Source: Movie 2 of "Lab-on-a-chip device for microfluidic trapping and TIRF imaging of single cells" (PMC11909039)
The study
The authors print micrometre-scale three-dimensional traps on glass coverslips by two-photon polymerization, enclose them in a PDMS microchannel, flow in living budding yeast (Saccharomyces cerevisiae, BY4741 background), and test how trap shape affects the holding and imaging of single cells at the glass.

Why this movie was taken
Two trap shapes, conical and wedge-shaped, are compared; this movie shows cells in wedge-shaped traps (tested entry width 5-6 µm, length 7-8 µm, height 6-8 µm). The plasma membrane protein Pma1 is tagged with GFP, so bright signal reports the cell membrane. The trap material, Ormocomp photoresist, is autofluorescent and can appear faintly. Greyscale, single panel; scale bar 10 µm. Motion was measured from epifluorescence time lapses with 0.15-1 s integration per frame, but the mode and frame interval of this file are not stated. Many frames are repeats, and the file may join several recordings, so an abrupt change may be a cut. Flow direction and status are not marked.

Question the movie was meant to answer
How do yeast cells behave over time inside wedge-shaped traps, and do they shift, rotate or jitter?

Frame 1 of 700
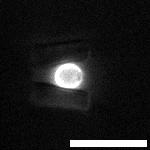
A single budding yeast cell sits wedged between the two converging walls of a printed trap, held by contact with the polymer rather than by any adhesion of its own that we can see. Its Pma1-GFP marks the plasma membrane. Pma1 is the proton pump that uses ATP to acidify the outside and build the gradient that drives nutrient uptake. In other work, yeast plasma-membrane proteins, including transporters, diffuse extremely slowly, about 0.0005 µm² per second (PMC5799302), so the Pma1 pattern can serve as a landmark on the cell. The stiff cell wall lets a yeast be pressed into a narrowing slot by flow while staying nearly round.

Here the cell is slightly oval, about 3.7 µm along the wedge and 3.3 µm across it, and lies partway in, midway between the walls and close to both, with about 3 µm free toward the narrow end and 1 µm to the mouth. No bud is evident, although a young bud could be dim because Pma1 is more abundant in mothers than in buds (PMC4175738). The bright rim fits membrane Pma1; the interior glow is probably mostly out-of-focus membrane. The rim is thinner and has a darker patch beside it on the mouth-facing side, an asymmetry that could reveal rotation.

The test is whether two-wall contact stops the cell shifting, turning or jittering. One frame cannot show that, nor whether the cell is metabolically active.

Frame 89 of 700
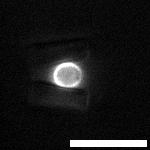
The cell stays lodged against the trap walls and does not visibly turn. The weaker stretch of Pma1-GFP and the dark patch beside it still face the mouth, and the cell keeps its size and slightly oval outline with no bud. The cell shifts by just under 0.2 µm, but the trap shifts by the same amount in the same direction to within a few hundredths of a micrometre, so this is drift of the whole device rather than slipping within the wedge.

The main change is a loss of Pma1-GFP signal, quickest at first and then slower, which leaves the membrane a crisper ring around an interior dimmed by about a fifth. Photobleaching is the likeliest cause, given that time course. The trap's faint glow is weaker evidence: beside the cell it falls by under a tenth, and it bleaches independently of GFP. Endocytosis would probably add bright internal spots or vacuolar signal, and none appears. Cytosolic acidification could also dim GFP on Pma1, but nothing here tests that. The interior fades along with the rim, which fits out-of-focus membrane, though slight refocusing could contribute.

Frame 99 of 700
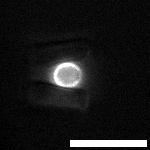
The cell holds its place and orientation, with no sign that it is creeping toward the narrow end, backing out or rolling. The weak stretch of Pma1-GFP still faces the mouth, and the cell's outline, size and distance from the wall it rests on stay the same within frame-to-frame flicker. Static contact with the walls, probably with flow pressing the cell inward, would explain this, though flow is not marked.

The dark patch beside that stretch sharpens and blurs from frame to frame, partly through compression, so it is a poorer landmark than first suggested; the rim asymmetry is the better guide to rotation. That asymmetry persists, which fits Pma1's slow diffusion and a cell that is not turning, but uneven focus on a tilted cell could also produce it.

Pma1-GFP shows no clear further loss, as expected over so short a stretch once the early, probably photobleaching, decline has slowed. No bud or bright internal spots appear.

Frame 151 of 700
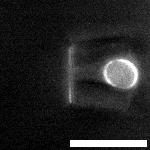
The movie goes dark for about 50 frames and then shows a second yeast cell in another wedge trap. The cell's size, its Pma1-GFP pattern and the visible trap all differ, so this is not the first cell growing or moving, and brightness cannot be compared across the switch.

This cell is larger and oval, about 4.6 by 3.9 µm, and it lodges at the mouth, with its outer end protruding by just under 1 µm and roughly 4 µm left empty toward the narrow end. The first cell, about 3.3 µm across the wedge, sat deeper. This fits a wedge that stops each cell where the gap matches its width, although two cells cannot establish that. The oval shape is probably natural, since yeast are often ovoid, but squeezing by the walls is possible.

Pma1-GFP is strongest on the mouth-facing membrane and weaker along the lower wall and at the upper, inward-facing side. Uneven focus or real patchiness could explain this; either way, it offers new landmarks for rotation. No bud is evident.

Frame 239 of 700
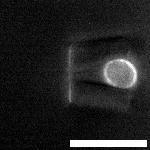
The second cell stays lodged at the wedge mouth, with no sign of rolling, slipping inward or escaping. Its strongest Pma1-GFP arc still faces up and out of the mouth, the weaker stretch still lies along the lower wall, and the long axis of the oval keeps its tilt. The outer edge draws in by about 0.1 µm while the inner edge barely moves. The trap shifts by about 0.06 µm the same way, so drift plus less glare from a dimming membrane explains this better than shrinkage or creep. Contact with the converging walls therefore seems enough to hold this larger cell too, even with its end exposed.

Pma1-GFP fades around the rim, mostly in the first third of the clip and then hardly at all, and the end wall's glow weakens in a similar way, again favouring photobleaching over loss of the pump. The interior dims by about as much as the rim, as in the first cell, which fits out-of-focus membrane rather than GFP accumulating inside. The inner-facing rim gradually softens while the end wall keeps its sharpness, so that end of the cell may be tilting slightly out of focus. No bright spots or vacuole-like signal appear, and there is no bud.

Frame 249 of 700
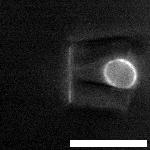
The second cell stays pinned at the wedge mouth, with no visible shift, roll or change in shape. The strongest Pma1-GFP arc still faces up and out of the mouth, the oval keeps its tilt, and the cell's position holds to about 0.02 µm. Budding yeast cannot swim or crawl, so movement here would have to come from flow, thermal jostling or growth. A free cell this size in water would be expected to wander by a few tenths of a micrometre in a second, so its stillness suggests firm wall contact, though the unstated frame interval and repeated frames limit that inference.

Pma1-GFP shows no clear further loss over this short stretch. The beads along the lower inward-facing membrane come and go between frames, so they are noise or compression rather than Pma1 clusters or endocytic sites. The inner rim's width flickers too, but on average it stays softer than when the clip began, so the slight tilt or defocus there persists. No bud appears.

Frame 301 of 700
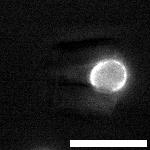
After another dark stretch of about 50 frames the movie shows a third yeast cell in another wedge. Cell size, Pma1-GFP pattern and trap appearance all differ, so the stronger membrane signal is not new Pma1 in the second cell; less prior bleaching, higher expression or different display settings could explain it.

This cell is the largest so far, about 4.9 by 4.4 µm, and its outer end protrudes just over 1 µm beyond the end of the lower wall. A third cell stopping shallow supports the idea that cell width sets the resting depth, although trap dimensions may differ.

Pma1-GFP is strong on the inward-facing and lower mouth-facing membrane but faint where the cell meets the lower wall. The second cell was also weaker there, so the polymer may be distorting light, or the membrane may curve out of focus; real Pma1 depletion, including at a young bud, remains possible. No separate bud is resolved. The sharp ends of this gap offer good landmarks for rotation.

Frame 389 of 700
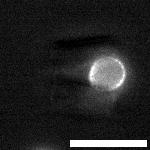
The third cell stays lodged in the wedge mouth but rocks slightly. It drifts by about 0.35 µm overall, and the trap drifts about 0.26 µm the same way, so most of this belongs to the device. On top of that, the cell steps about 0.1 µm toward the mouth near frames 305-309 and 371 while the trap does not, and each time settles back within 10-15 frames. In the first step its inward-facing rim sharpens from a broad band to a thin line, which fits a small out-of-plane rocking on the walls rather than sliding. It turns by no more than about 3 degrees in the image plane, and the weak Pma1-GFP stretch stays beside the lower wall.

Pma1-GFP fades, mostly early and then levelling, as does the lower wall's glow, again favouring photobleaching. However, the upper, inward-facing membrane weakens and blurs more than the mouth-facing rim, and the outline becomes slightly rounder. Bleaching alone would not explain this uneven change. The trap edges also soften a little, so focus drift, slow tilting or both probably show a different section of the cell. Redistribution of Pma1 seems less likely, since no new bright region or internal spots appear.

The faint outline along the lower wall becomes harder to see, which gives no evidence of an emerging bud.

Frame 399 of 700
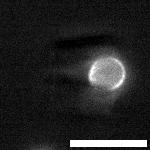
The third cell stays jammed in the wedge mouth, neither shifting nor rolling measurably: over this stretch it holds position to about 0.03 µm and turns by less than 2 degrees in the image plane. The ends of the weak Pma1-GFP stretch beside the lower wall wander a little with no consistent direction. Rolling out of plane would probably carry the gap off or reshape it, and it persists. The earlier small rocking steps do not recur here. Contact with the walls therefore seems to resist turning as well as sliding, though one short stretch cannot show for how long.

The upper membrane signal flickers between frames, but on average it stays weaker and blurrier than when the clip began, so the uneven fading is a lasting change and still fits focus drift or slight tilt. The inward-facing Pma1-GFP arc stays broader than the mouth-facing rim, probably because the membrane slopes through the focal depth there. No clear further dimming, bud or bright internal spots appear.

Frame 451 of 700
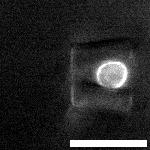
After a further dark stretch of about 50 frames the movie shows a fourth yeast cell in another wedge: cell size, membrane pattern and visible trap walls all differ, so neither the smaller outline nor the stronger Pma1-GFP signal is a response of the third cell.

This oval cell, about 4.2 by 3.6 µm, rests fully inside the mouth by roughly 0.6 µm, with about 3 µm empty before the end wall. It fits the order so far, with narrower cells lodging deeper, as expected if the narrowing gap sets the stopping point. The upper wall is faint, but its mouth-facing end can be made out and the cell lies midway between the walls, so contact with both is plausible although the upper contact itself is not resolved.

Pma1-GFP is strong around most of the membrane but weak beside the lower wall, as in the two preceding cells. Randomly oriented cells would be unlikely to align real gaps this way, so the polymer probably disturbs light there, although the first cell's near-saturated rim showed no such gap. That makes the gap a poorer rotation landmark than I assumed for the third cell, because it could stay put while a cell turned. The oval's tilt is a safer guide here. No bud is evident.

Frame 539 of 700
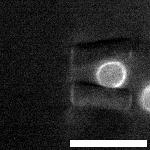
The fourth cell stays lodged inside the wedge while another yeast cell wanders just outside, a useful comparison in the same channel. The outside cell's Pma1-GFP rim flickers into view beyond the mouth around frames 493-505, disappears, then returns from about frame 513 roughly 0.5 µm nearer. It then moves sideways by about 1.6-1.8 µm, from in front of the mouth to past the end of the lower wall, without coming in. These could be different cells, and its blurred rim and flickering brightness fit motion or a height outside the focal plane. Such movement suggests thermal wandering or a weak, fluctuating cross-flow rather than a steady inward stream. That weakens my suggestion that flow keeps pressing cells in; wall contact may be enough.

The trapped cell keeps the tilt of its oval, and its outer edge recedes only 0.1-0.2 µm, with slight trap drift and less glare probably contributing. Its Pma1-GFP fades, mostly early, along with the trap's end wall, again fitting photobleaching. The newcomer has not reached the trapped cell, so nothing yet tests whether a collision could dislodge it.

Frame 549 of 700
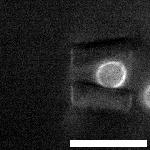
The trapped fourth cell stays still while its neighbour outside remains mobile, so the contrast begun earlier now holds frame by frame. The outside cell's Pma1-GFP rim backs away from the mouth by roughly 0.5-1 µm while dimming by about a third and sliding some 0.7 µm farther along the end of the lower wall, then returns much of the way. Meanwhile the trapped cell moves by only about 0.02 µm, and its oval keeps its tilt.

Reversals like this fit Brownian wandering or fluctuating flow, not steady carriage into the trap; the unstated frame interval prevents separating them. Whichever jostles the neighbour, the trapped cell is sheltered from it or resists it.

The trapped cell lies midway between the lower wall and the fainter upper wall, in a gap close to its own width, so two-wall wedging is the likeliest hold. It is not proven, since the upper contact itself is not resolved. Sticking to the lower wall or glass could also help, and the neighbour, which may touch neither, does not rule that out.

Pma1-GFP changes only within flicker. No bud or collision appears.

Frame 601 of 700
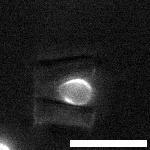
After a last dark stretch of about 50 frames the movie shows a fifth yeast cell in another wedge: the cell's shape, its Pma1-GFP pattern, the trap's position and the neighbour all differ. This elongated cell, about 4.3 by 3.4 µm, rests on the lower wall just inside the mouth, with roughly 3 µm empty toward the narrow end. Its width across the wedge falls between the first and fourth cells', and its centre lies about as far from the end wall, 5.5 µm against 5.0 and 5.4, so it fits the idea that width sets the depth. The end of the upper wall shows faintly at the mouth and the cell lies midway between the walls, so two-wall contact is likely, although one-sided adhesion is not excluded.

Pma1-GFP is strong along the upper, outward-facing membrane and in a short stretch against the lower wall, but faint at the inward and mouth-facing ends. The bright stretch shows that lying beside polymer need not dim the signal, as I suggested for the fourth cell. A tilted oval with its ends out of focus could produce this pattern; real Pma1 patchiness is also possible. The separated arcs are useful rotation landmarks.

A blurred bright object outside the trap is probably another cell. No bud is evident.

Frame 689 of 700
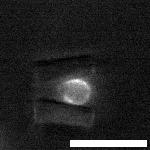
The fifth cell keeps its place and in-plane orientation on the lower wall: its upper Pma1-GFP arc and the short stretch beside the polymer stay within about 0.1 µm of where they were. Its visible outline does change, gradually. The inward end dissolves into diffuse glow and the membrane edge there seems to retreat by roughly 0.5 µm, leaving a rounder, blurrier profile of about 3.7 by 3.4 µm. Real shrinkage should not leave a haze where the end had been, so slow tilting or lifting out of plane, or focus drift, is more likely. The membrane softens all round and most toward the inward end, while the trap's end wall stays equally sharp, which favours movement of the cell over refocusing, but tall walls are a poor focus reference.

Overall dimming, steepest early, again fits photobleaching, and no internal spots or bud appear.

The probable neighbour flickers strongly in the first frames and fades from view by about frame 635, far faster than the trapped cell bleaches, so it most likely moved away, while the trapped cell stayed.

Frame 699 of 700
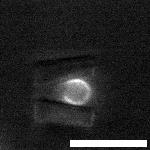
The fifth cell remains lodged against the lower wall, with no measurable sliding or in-plane rolling. Its upper Pma1-GFP arc and the stretch beside the polymer hold position to within about 0.04 µm, and the hazy opening still faces the narrow end. The earlier change there does not progress; whether tilt or focus drift caused it remains unresolved. The mouth-facing membrane weakens and returns between frames, so this is flicker rather than Pma1 redistribution. No bud or internal spots appear.

The faint edge at the mouth between the upper dark line and the cell, present since this clip began, is most likely the end of the upper wall. The dark line would then be that wall's outer side, and its inner face lies close to the cell, which supports two-wall wedging. A faint glow has returned where the probable neighbour had been, so that cell may be hovering outside the focal plane rather than gone.

Across the five cells, wedges prevent obvious escape or in-plane rotation in these clips, without showing that trapped cells grow, or how they respond to strong flow.

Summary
Each wedge holds one walled, non-motile yeast cell while Pma1-GFP, the tagged proton pump, outlines its plasma membrane. The stiff cell wall probably lets the narrowing polymer walls stop the cell without crushing it. Each cell lies about midway between the lower wall and a fainter upper wall, in a gap close to its own width, although the upper contact itself is not resolved. The file gives no frame interval, so times are frame numbers.

The movie joins five recordings of different cells, first seen at frames 1, 151, 301, 451 and 601 and separated by dark stretches of about 50 frames. The two widest cells, the second and third, protrude from the mouth; the other three sit inside it. Each cell stays put through its clip, and most small shifts follow drift of the trap. The third cell also rocks by about 0.1 µm twice (frames 301-323 and 369-385). Pma1-GFP fades mostly early in each clip, with no internal build-up, so photobleaching is likelier than loss of the pump. A neighbour wanders outside the fourth cell's trap (frames 493-549), moving about 1.6-1.8 µm sideways from frame 517 to 539. The fifth cell's inward end blurs by frame 689, through tilt or focus drift. No bud, division or clear internal GFP spots appear.

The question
The movie answers this largely for these clips. In the image plane, the trapped cells neither escape, slide measurably along the walls nor visibly rotate; turning stays below about 3 degrees. Over the short stretches (frames 89-99, 239-249, 389-399, 539-549 and 689-699) position holds to about 0.01-0.04 µm. Over whole clips, apparent movement relative to the trap is about 0.05-0.16 µm, largest in the third cell because of its rocking. In the paper's companion movie of conical traps, one cell shifts by about 0.6 µm and turns by up to about 20 degrees while its trap stays still, so motion of that size would have been detected here. The mobile neighbour also shows that an untrapped cell nearby can move while the wedged one stays still.

Out-of-plane tilt remains possible, most clearly for the third and fifth cells (frames 389 and 689). Unknown timing and flow, repeated frames and few cells prevent a rate of motion or a test of holding strength.

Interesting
First, none of the five cells shows a bud, whereas growing cultures usually contain many budded cells. The wedges may favour unbudded cells, or the culture may be resting. Confidence is low, because buds can be dim in Pma1-GFP (PMC4175738) or out of focus. Brightfield imaging with a bud-neck marker, comparing trapped with free cells, would test this.

Second, Pma1-GFP is weak beside the lower wall in the second, third and fourth cells, but bright there in the first and fifth. Optical distortion by the polymer or uneven focus is likeliest; real Pma1 patchiness is possible. Confidence in the cause is low. Z-stacks of the same cell before and after trapping, with a uniform membrane dye, would separate these.

Third, resting depth follows cell width: cells about 3.3, 3.4, 3.6, 3.9 and 4.5 µm across the wedge have their centres about 5.0, 5.5, 5.4, 6.5 and 7.1 µm from the end wall. Depth may therefore report cell width. Confidence is moderate, with five cells and traps that may differ. Measuring many cells in identical traps at known flow, while following growth, would show whether growing cells are pushed outward.

